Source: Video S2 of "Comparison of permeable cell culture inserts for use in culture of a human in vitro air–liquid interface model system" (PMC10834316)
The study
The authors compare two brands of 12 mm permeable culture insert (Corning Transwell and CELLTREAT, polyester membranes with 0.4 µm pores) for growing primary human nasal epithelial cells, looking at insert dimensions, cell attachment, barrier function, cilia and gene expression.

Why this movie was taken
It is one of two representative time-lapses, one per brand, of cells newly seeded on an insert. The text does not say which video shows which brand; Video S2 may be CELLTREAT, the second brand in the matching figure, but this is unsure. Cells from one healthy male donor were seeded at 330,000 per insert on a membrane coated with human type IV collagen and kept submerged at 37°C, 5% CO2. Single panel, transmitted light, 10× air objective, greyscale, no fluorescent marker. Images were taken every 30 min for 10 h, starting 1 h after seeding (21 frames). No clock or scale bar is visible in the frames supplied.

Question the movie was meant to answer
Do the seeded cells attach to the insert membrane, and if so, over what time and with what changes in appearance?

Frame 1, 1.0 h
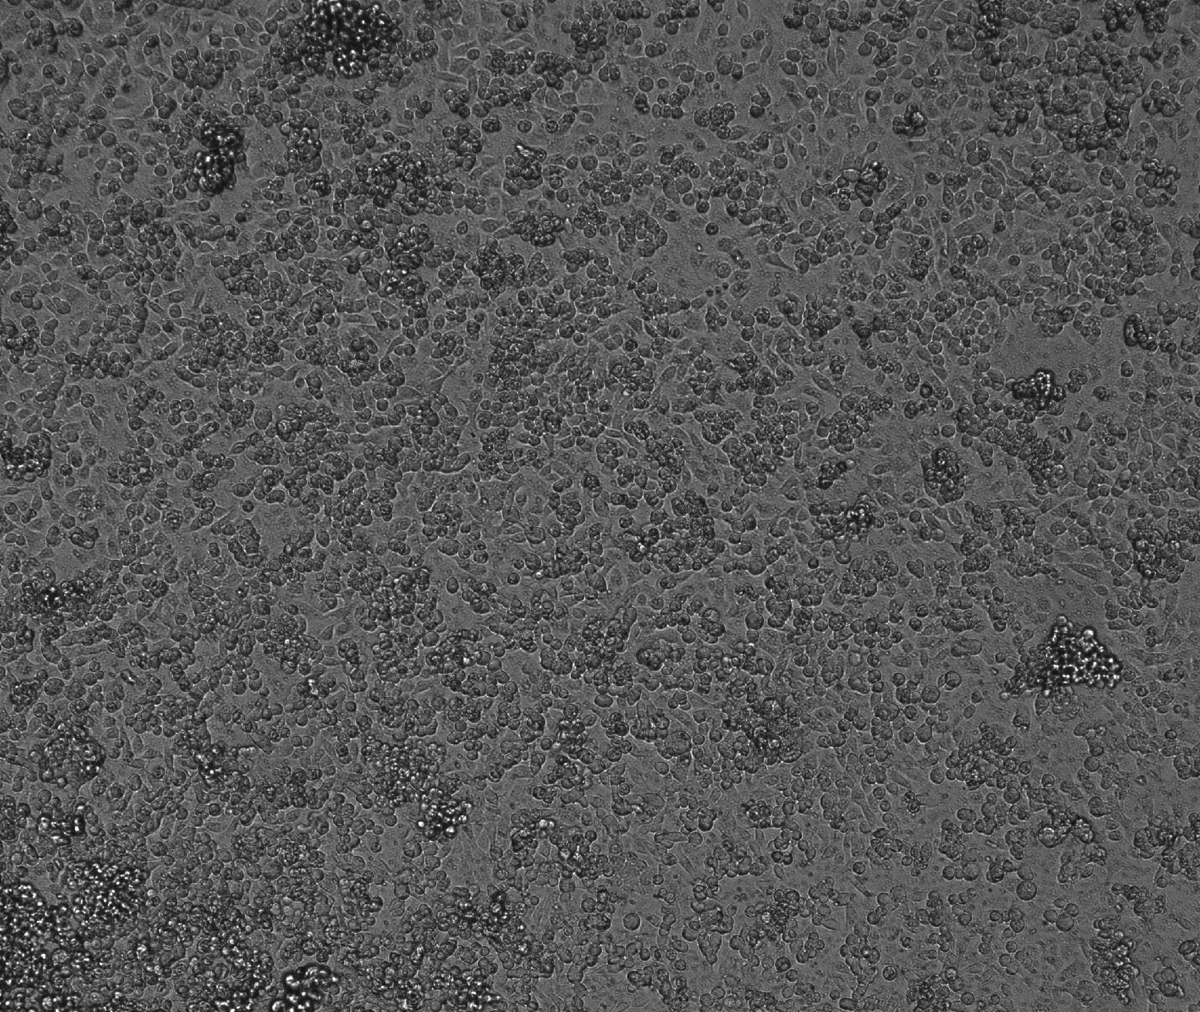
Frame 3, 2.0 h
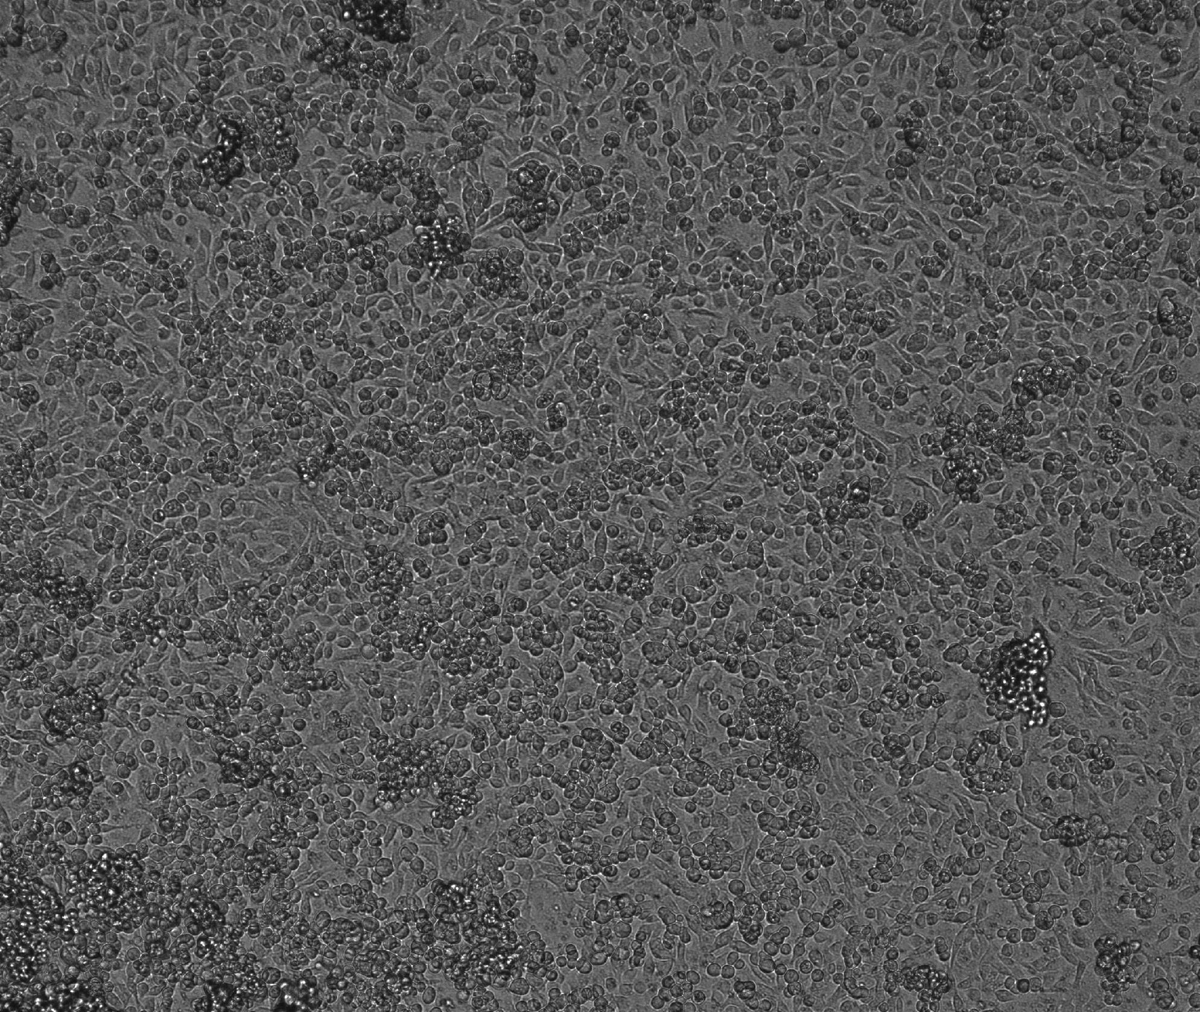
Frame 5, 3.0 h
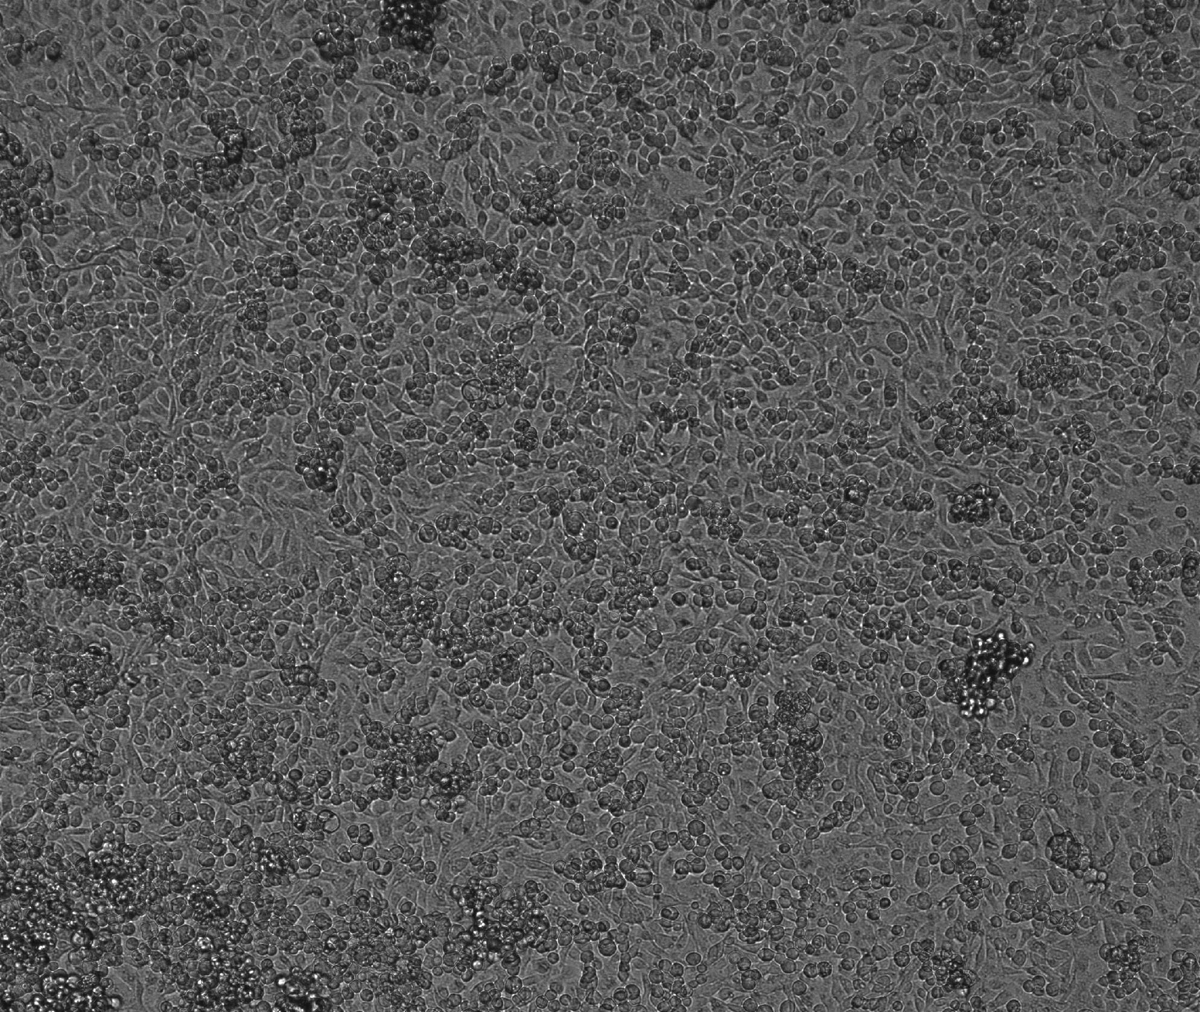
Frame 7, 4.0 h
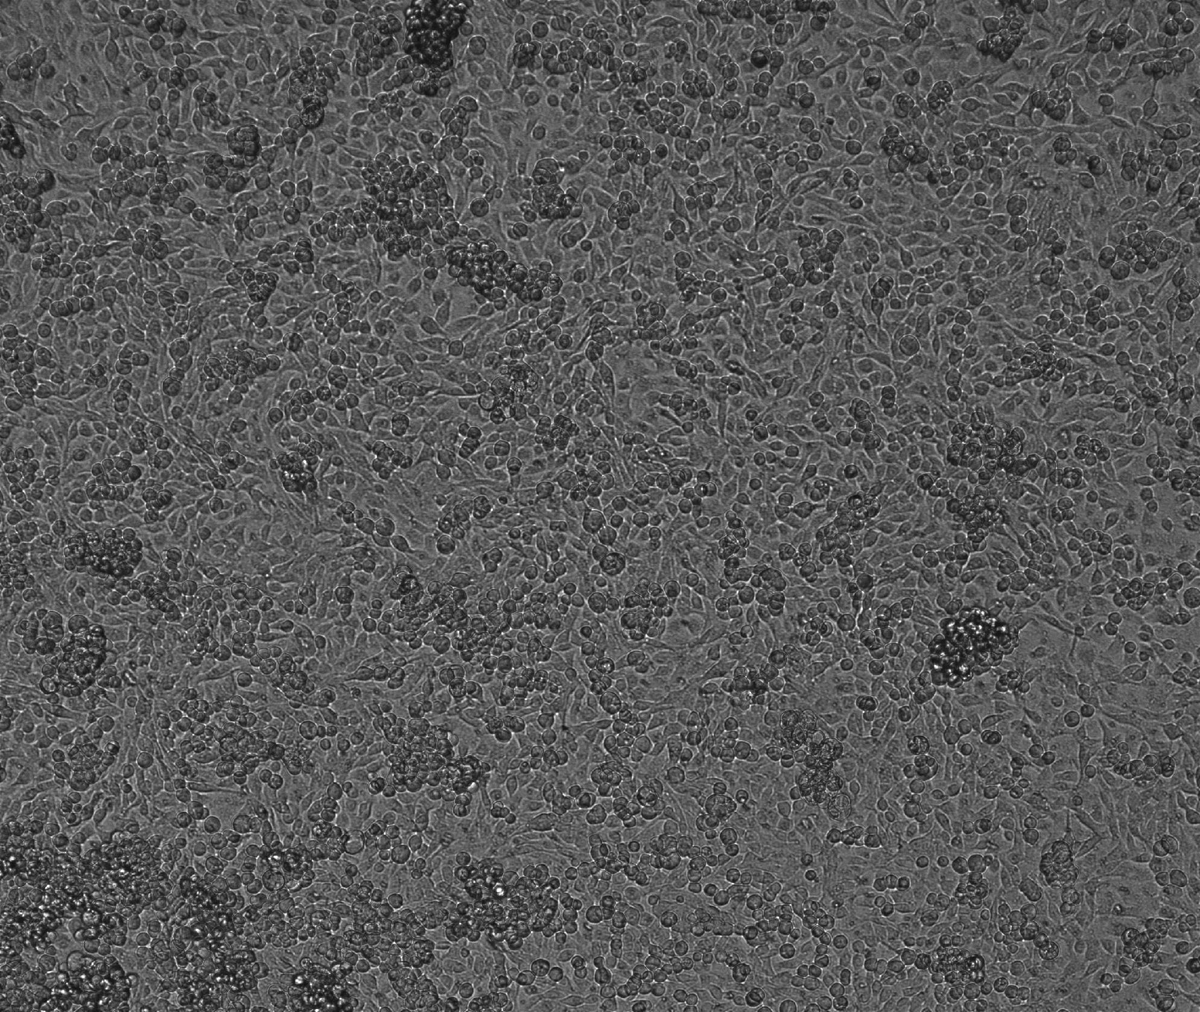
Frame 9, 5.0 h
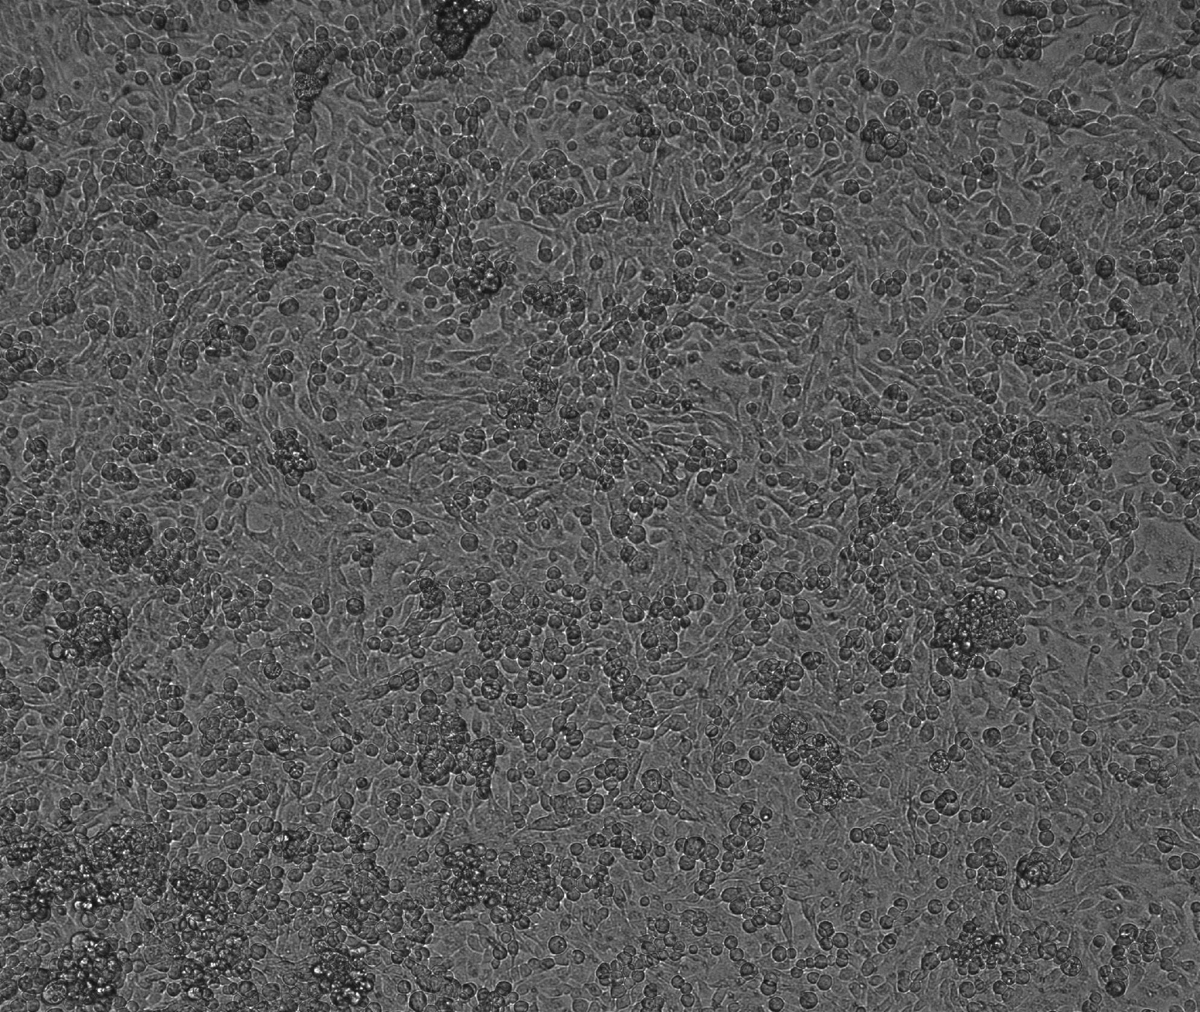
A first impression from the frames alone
The right-hand clump reverses direction at about 4.5 h, so the shared heading is acquired rather than present from the start. Seen: the right-hand clump moves leftward, toward the middle of the field, from 1 to about 4 h, with its largest step in the first interval. It pauses near 4.5 h, then moves rightward and upward with the layer. Over the same early hours the top clump moves steadily rightward, so the two sides first converge. Inference: a constant tilt, steady medium flow or stage drift would not readily reverse one clump while another holds its course. The early phase may be local contraction or gathering of a weakly anchored layer. The later phase may begin once spindle cells align and share polarity, since the reversal coincides with stream formation. The notes record differing directions and later drift, but not this reversal or its timing.

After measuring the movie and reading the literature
One cell clump backtracks, mostly without its neighbours
One of five followed clumps of freshly seeded human nasal cells moved about 100 pixels left and then came back, while cells around it went slightly left only in the first half hour and increasingly right afterwards, so its late U-turn does not mark a reversal of the whole layer.

The claim is that the right-hand clump's reversal shows the nasal cell layer acquiring its heading late. First, the limits: single cells cannot be linked at 30 min sampling, force and fluid flow cannot be tested, one clump shows a full reversal, and the reversal did not repeat in the other movie.

The reversal itself is real. The clump moves left in six of six intervals from 1 to 4 h, about 100 px in all, turns at 4-5 h and returns. Bright footprints at 1 and 4 h do not overlap, although folding inflates the first step. Fixed texture moves no more than 0.6 px between frames, which excludes stage or insert drift. The direction after the turn is misdescribed: it rises before turning, then goes right and slightly down. Of five clumps followed, one reverses fully, one creeps 11 px left and then turns, two move right throughout, and one is static until lost.

Do surrounding cells reverse too? With the clump masked, neighbours out to 220 px lean left in the first interval (z -1.9; -5.2 in the nearer 160 px), weakly right in the next two, and clearly right in the last three intervals of the clump's leftward path (z 2.6-3.6). In the nearer ring two of those three are ambiguous. So some early local gathering may be shared, perhaps explaining part of the largest step, but neighbours lean right before the clump turns. Its turning time therefore does not date the layer's heading. Local alignment also does not precede the turn: coherence there is flat until 7 h, while the same measure rises in the upper left.

The broader idea that order builds with time is supported. Coherently matched blocks rise from 24 to 226 of 270 and polarity reaches 0.88; in Video S1 it climbs from about 0.3 to 0.94, also toward upper right. Video S1's lower-right clump moves no more than about 8 px left before going right, so it is not a repeat.

My reading, inferred, is a mainly clump-specific excursion ended as the aggregate flattens onto a sheet already leaning right; flattening and turning coincide. The cause of the leftward travel is unknown.

The paper reports only attachment and spreading; Figure 2, the only figure of this experiment, has no tracks, and Figures 1, 3 and S1 show other things. Emergence of polar order and direction flips is known in keratinocyte sheets, and opposite basal and bulk motion in aggregates is known. What remains is one unusual clump.

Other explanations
1. Early local gathering or contraction shared with nearby cells, later overtaken by the rightward flow (about 25%). For: neighbours lean left in 1 of 6 leftward intervals (f1-2), plus the 11 px creep of one aggregate. Against: from f2 on no interval is leftward by z in any of the four mask settings; 2 of 5 clumps move right from the start. This could explain the first step but not the continuing leftward path to 4 h.
2. Local spindle alignment triggers the turn (<10%). Against: orientation coherence in the clump region is flat at 0.11-0.15 from f1 to f13 and 0.15-0.16 from f15, 2-3 h after the turn; the same measure rises from 0.06 to 0.21 in the upper left. Clump texture and focus reduce its power.
3. Medium convection or settling pushes a loose clump early (about 10%). Untested; could include the first-interval leftward lean.
4. Stage drift, insert settling, splice (<2%): excluded by registration.
5. Reshaping only (<5%): footprints do not overlap, though folding inflates the first step.

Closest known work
Nearest, PMC11023523 (opened): HaCaT sheets go from disorder to long-range polar order through vortex-antivortex annihilation, and show polar flipping over large distances. Same: a shared heading acquired with time. Different: serum/EGF-stimulated quiescent confluent sheets, not newly seeded airway cells; no aggregate moving against its neighbours.
PMC6131553 (opened): long-range coordinated migration in keratinocyte sheets without a wound.
PMC11285874 (opened): adherent aggregates with bulk flow opposite to basal protrusion; radial, on micropatterns, no net U-turn.
PMC7075903 (abstract only) and PMC8786814 (abstract only): correlated sheet motion; cluster durotaxis.
Left as new: only a single airway-cell aggregate that backtracks during attachment. No nasal-cell report was found in one targeted search.

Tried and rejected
Block matching finds almost no reliable vectors before about 4 h; late frames serve as its positive control. A check returned nothing (repeated as 15) and a check returned nothing (repeated, lighter, as 39). Tracks of two small neighbours jumped between objects and were dropped. The 65 px mask gave contradictory peaks, including leftward (-8,+3) for f4-8; summed correlation with an 80 px mask gave rightward f3-8, and f1-4 barely above null, which hid the leftward first interval that the per-pair test then exposed. Individual per-pair peaks are noisy (for example (14,-30) at f6-7), so only left-right mass was used; z rests on 14 shifts. The apparent S1 left-right excursion seen by eye was not upheld by measurement.

